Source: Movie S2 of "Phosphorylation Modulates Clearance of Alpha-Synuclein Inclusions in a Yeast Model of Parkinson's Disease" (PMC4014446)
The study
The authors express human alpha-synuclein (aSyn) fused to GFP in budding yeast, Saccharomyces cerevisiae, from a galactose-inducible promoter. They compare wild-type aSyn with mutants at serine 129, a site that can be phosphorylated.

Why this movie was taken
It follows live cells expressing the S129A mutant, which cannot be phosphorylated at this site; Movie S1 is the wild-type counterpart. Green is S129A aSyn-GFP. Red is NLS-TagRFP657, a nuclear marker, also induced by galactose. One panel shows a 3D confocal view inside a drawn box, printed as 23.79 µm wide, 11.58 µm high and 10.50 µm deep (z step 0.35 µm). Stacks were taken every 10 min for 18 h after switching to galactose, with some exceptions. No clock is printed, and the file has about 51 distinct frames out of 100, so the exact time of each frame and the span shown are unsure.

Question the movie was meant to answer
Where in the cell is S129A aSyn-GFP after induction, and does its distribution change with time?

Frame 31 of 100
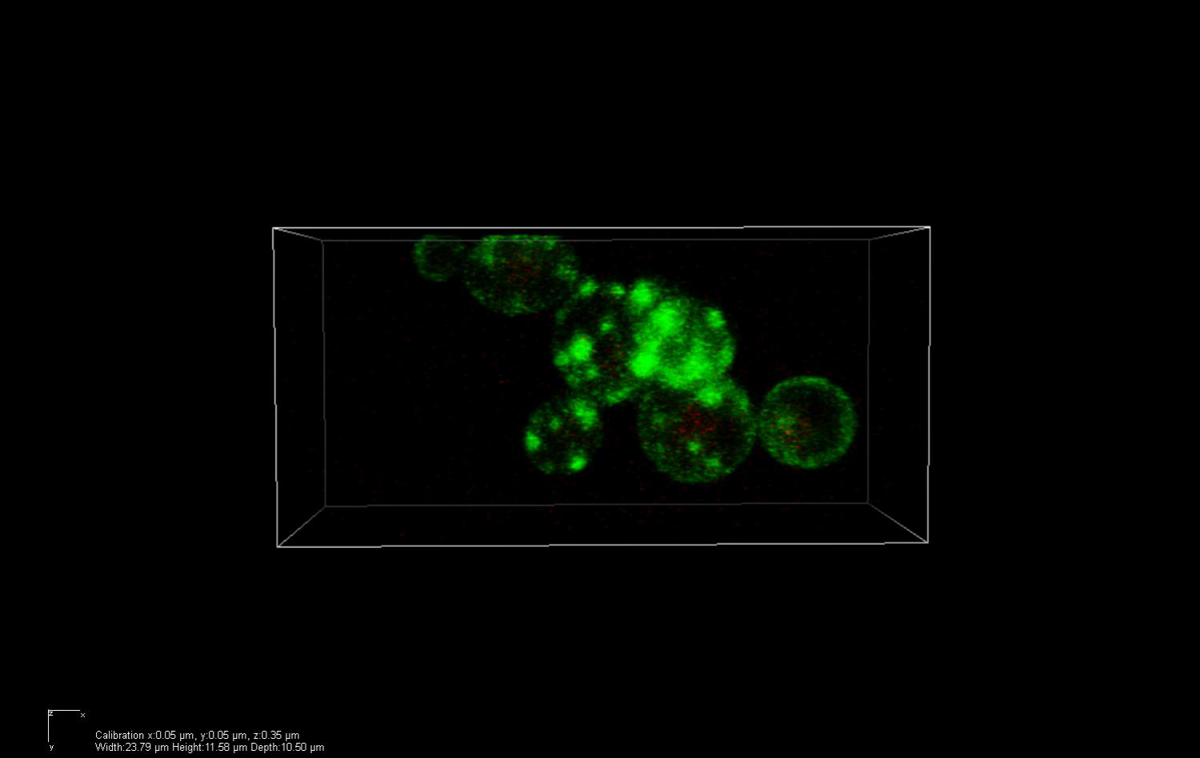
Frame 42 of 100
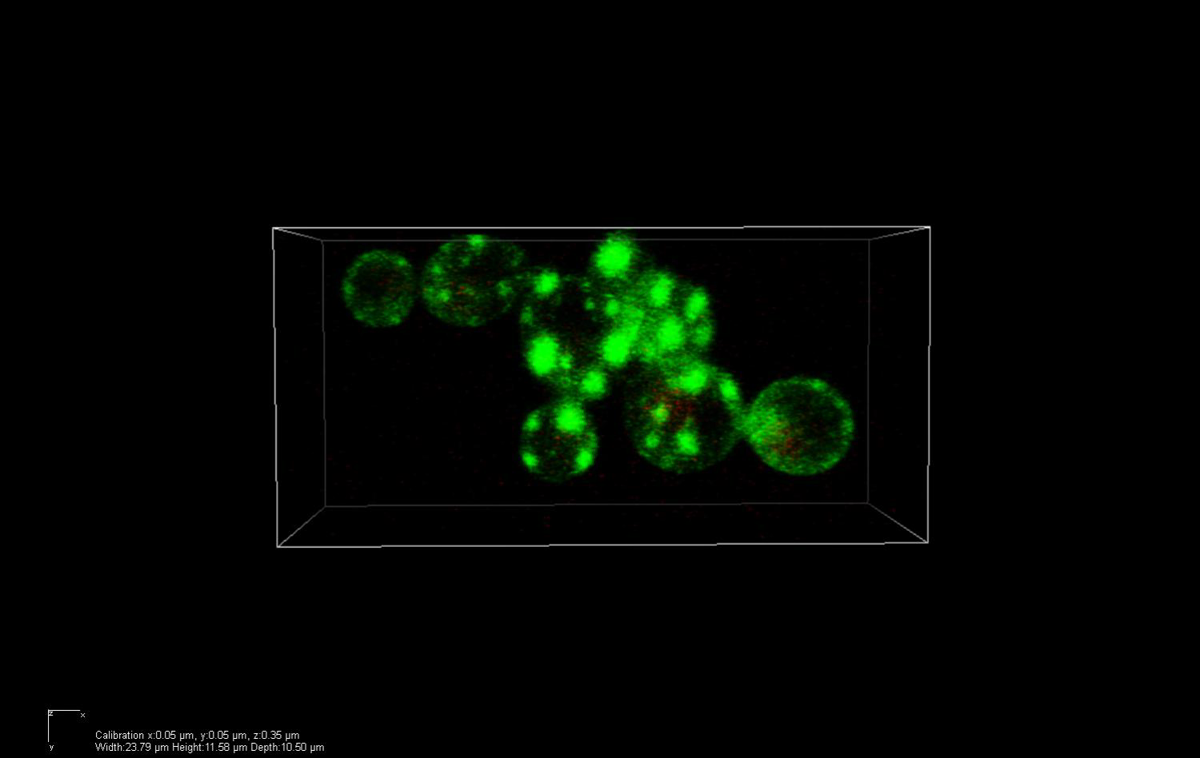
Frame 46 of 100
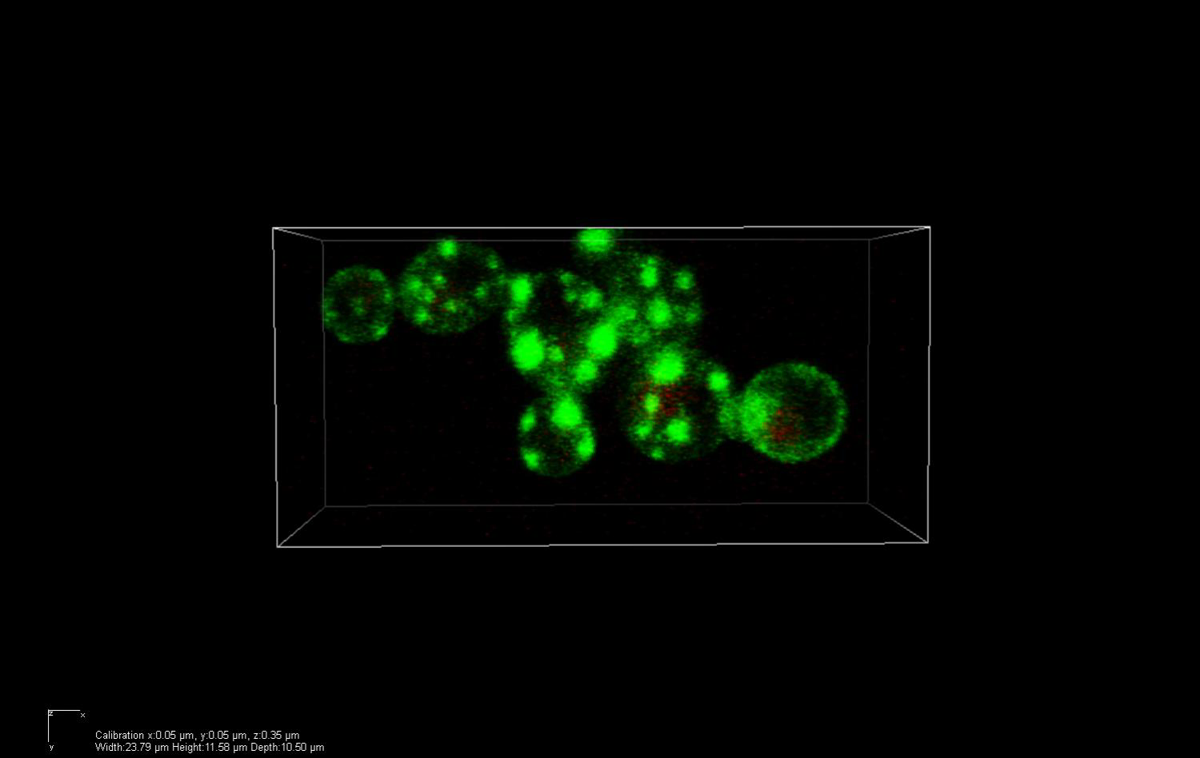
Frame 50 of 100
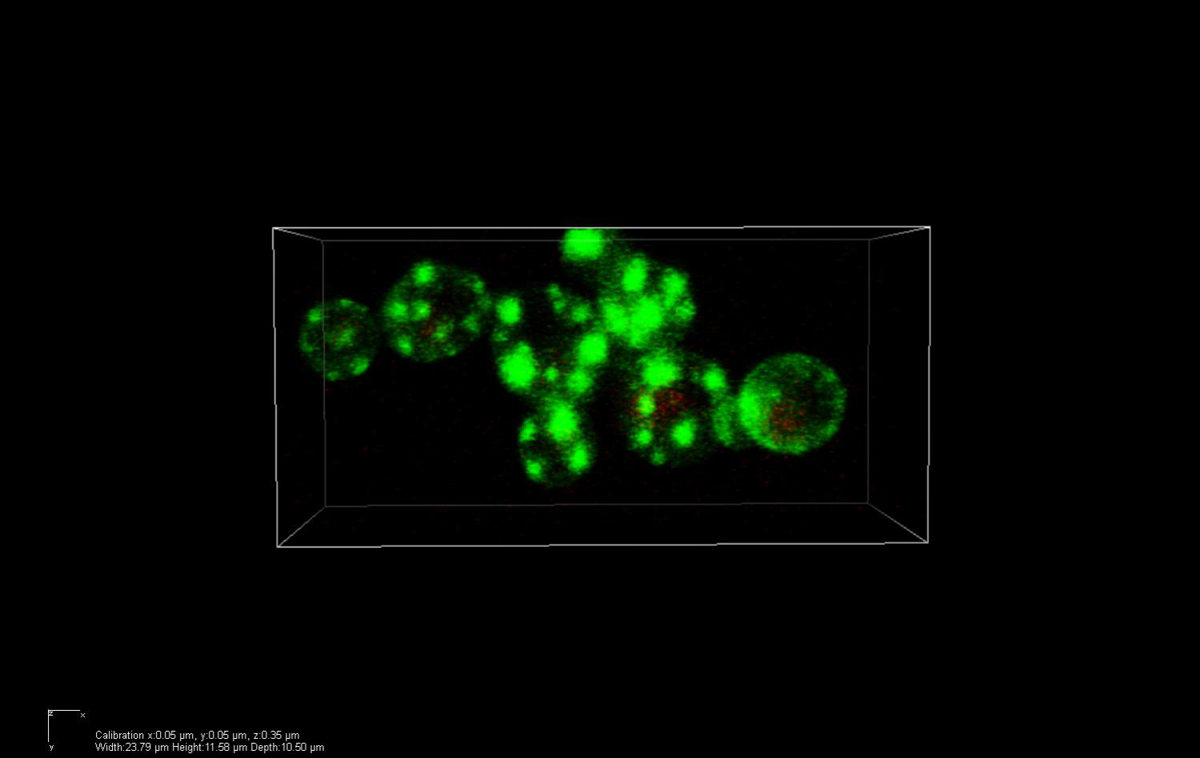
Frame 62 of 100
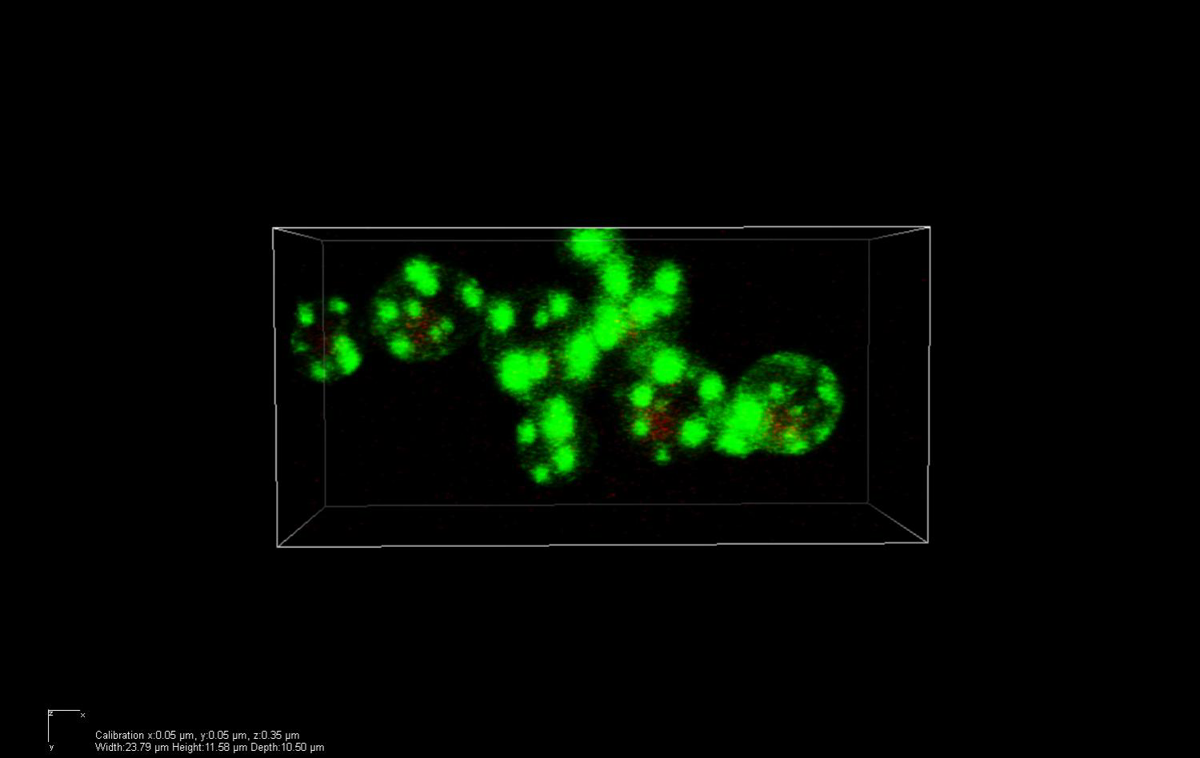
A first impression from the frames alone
The smooth-rimmed daughter re-buds while its focus-bearing mother does not: reversal of the usual order. Seen: after the nuclear division around frames 22-24, the mother gains foci by frame 31 and shows no new bud or second nuclear division to the end. The daughter stays nearly focus-free, starts a projection around frames 42-50 and divides its nucleus around frames 68-72. The uppermost cell also starts its bud (about frame 20) when it has few foci. Established: budding yeast mothers normally re-bud before their smaller daughters. Inference: focus load, or what causes it, may hold cells before budding, while focus-free cells still enter the cycle. Only one mother-daughter pair shows the reversal, and age or stress could explain it.

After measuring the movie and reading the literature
The mother divided again first, hidden behind neighbours
In the one mother-daughter pair at issue, the yeast mother full of alpha-synuclein clumps did not stop: her nucleus almost certainly divided again about 80-90 minutes before her smoother daughter's did, with the new nucleus hidden against a bright neighbouring cell.

First, what could not be tested: the wall of the mother's second bud is not visible, so when and where she budded is unmeasured, and there is no second S129A colony. What can be tested, nuclear division, goes against the claim in the only pair it rests on (0 of 1).

The claim is that a mother with alpha-synuclein foci stopped cycling while her smooth-rimmed daughter budded and divided. The daughter's half is right: her nucleus arrives at frames 22-24, a projection forms at 42-50 and her nucleus splits at 68-72.

The mother's half is wrong. Her nucleus is round at frame 46 and stretched at 52; at 54 a second compact nucleus lies beside it, and the two are apart by frame 60. Thresholded red was 87,483 before, 77,895 in the two pieces at frame 54 and 86,275 at 56. In fixed circles, the mother's fall (18%) and the new site's gain (3.3-fold) at 52-54 are each the largest of 37 steps, while the daughter's nucleus rises. Bright green foci elsewhere do not produce such red. Against this, fixed circles recover only about 60% of the lost signal at frame 54, and an earlier background choice gave a second apparent fall at 62-64 that vanished with a clean background.

So the mother's second nuclear division very probably comes 8-9 distinct frames before her daughter's, about 80-90 minutes at the stated interval. She carried foci from frame 31 and still divided. The main rival is that the new spot is the bright neighbour's own nucleus moving into view; its timing with the mother's stretch and loss makes this unlikely, about 6%.

In wild-type movies the mother leads in 3 of 3 readable pairs, one narrowly. Movie S4 holds one cropped cell and cannot be used. These are too few to say anything about focus load and the cell cycle, and no cause was tested.

The paper passages and the figures viewed (2, 7, 9, S1) treat inclusion timing, trafficking and toxicity, not budding order. Longer G1 in daughters is established, and G1 delay by enforced aggregation is published for another protein. Nothing new remains except one untestable hint: this mother shows no third division in her last 22-23 distinct frames. The finding is best treated as a projection error.

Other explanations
1. The new spot is the bright cell's own nucleus coming into view (about 6%). For: that cell otherwise shows no clear nucleus and the green view shifts at frames 48-50. Against: the spot appears at 52-54, not 48-50, beside a stretched nucleus and in the very step of the mother's largest loss.
2. True reversal: foci hold the mother (about 2%). It would need rival 1 to be right as well, with no hidden bud.
3. Green bleed-through (under 1%). Against: red at the site is 1.4-2 times or more the maximum on bright green foci elsewhere, and green there is lower than before.
4. The daughter's projection is the mother's bud (under 2%). Against: the daughter's nucleus stretches and splits into it at 68-72.

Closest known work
Nearest: PMC2756959 (opened, passages): daughters have a longer G1 than mothers; same order as the 1 S129A pair and 3 WT pairs here; it does not involve aSyn. Nothing is left as new on this point. PMC6744273 (opened, passages): enforced protein aggregation delays G1 through chaperones and Cln3; this is the first reader's idea, already published for another protein and not shown by this pair. PMC6612645 (opened, passages): aSyn causes cell cycle re-entry and S-phase arrest in stationary-phase yeast; different state, no order found in the passages read. PMC4635334 (not opened; search): deposit kept in ageing mothers.

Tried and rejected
Repeated frames: 51 distinct, used for timing. Bud of the mother sought in green from frame 24: a patch at her upper edge becomes a focus inside her, so not taken as a bud. Bright-cell background disc rejected as contaminated by the new nucleus after about frame 60; replaced by an empty-field background. The bright cell as the mother's bud: unlikely, since it is full-sized at frame 1 while the right-hand daughter is still growing. Red rises through the movie, so only adjacent steps were compared.

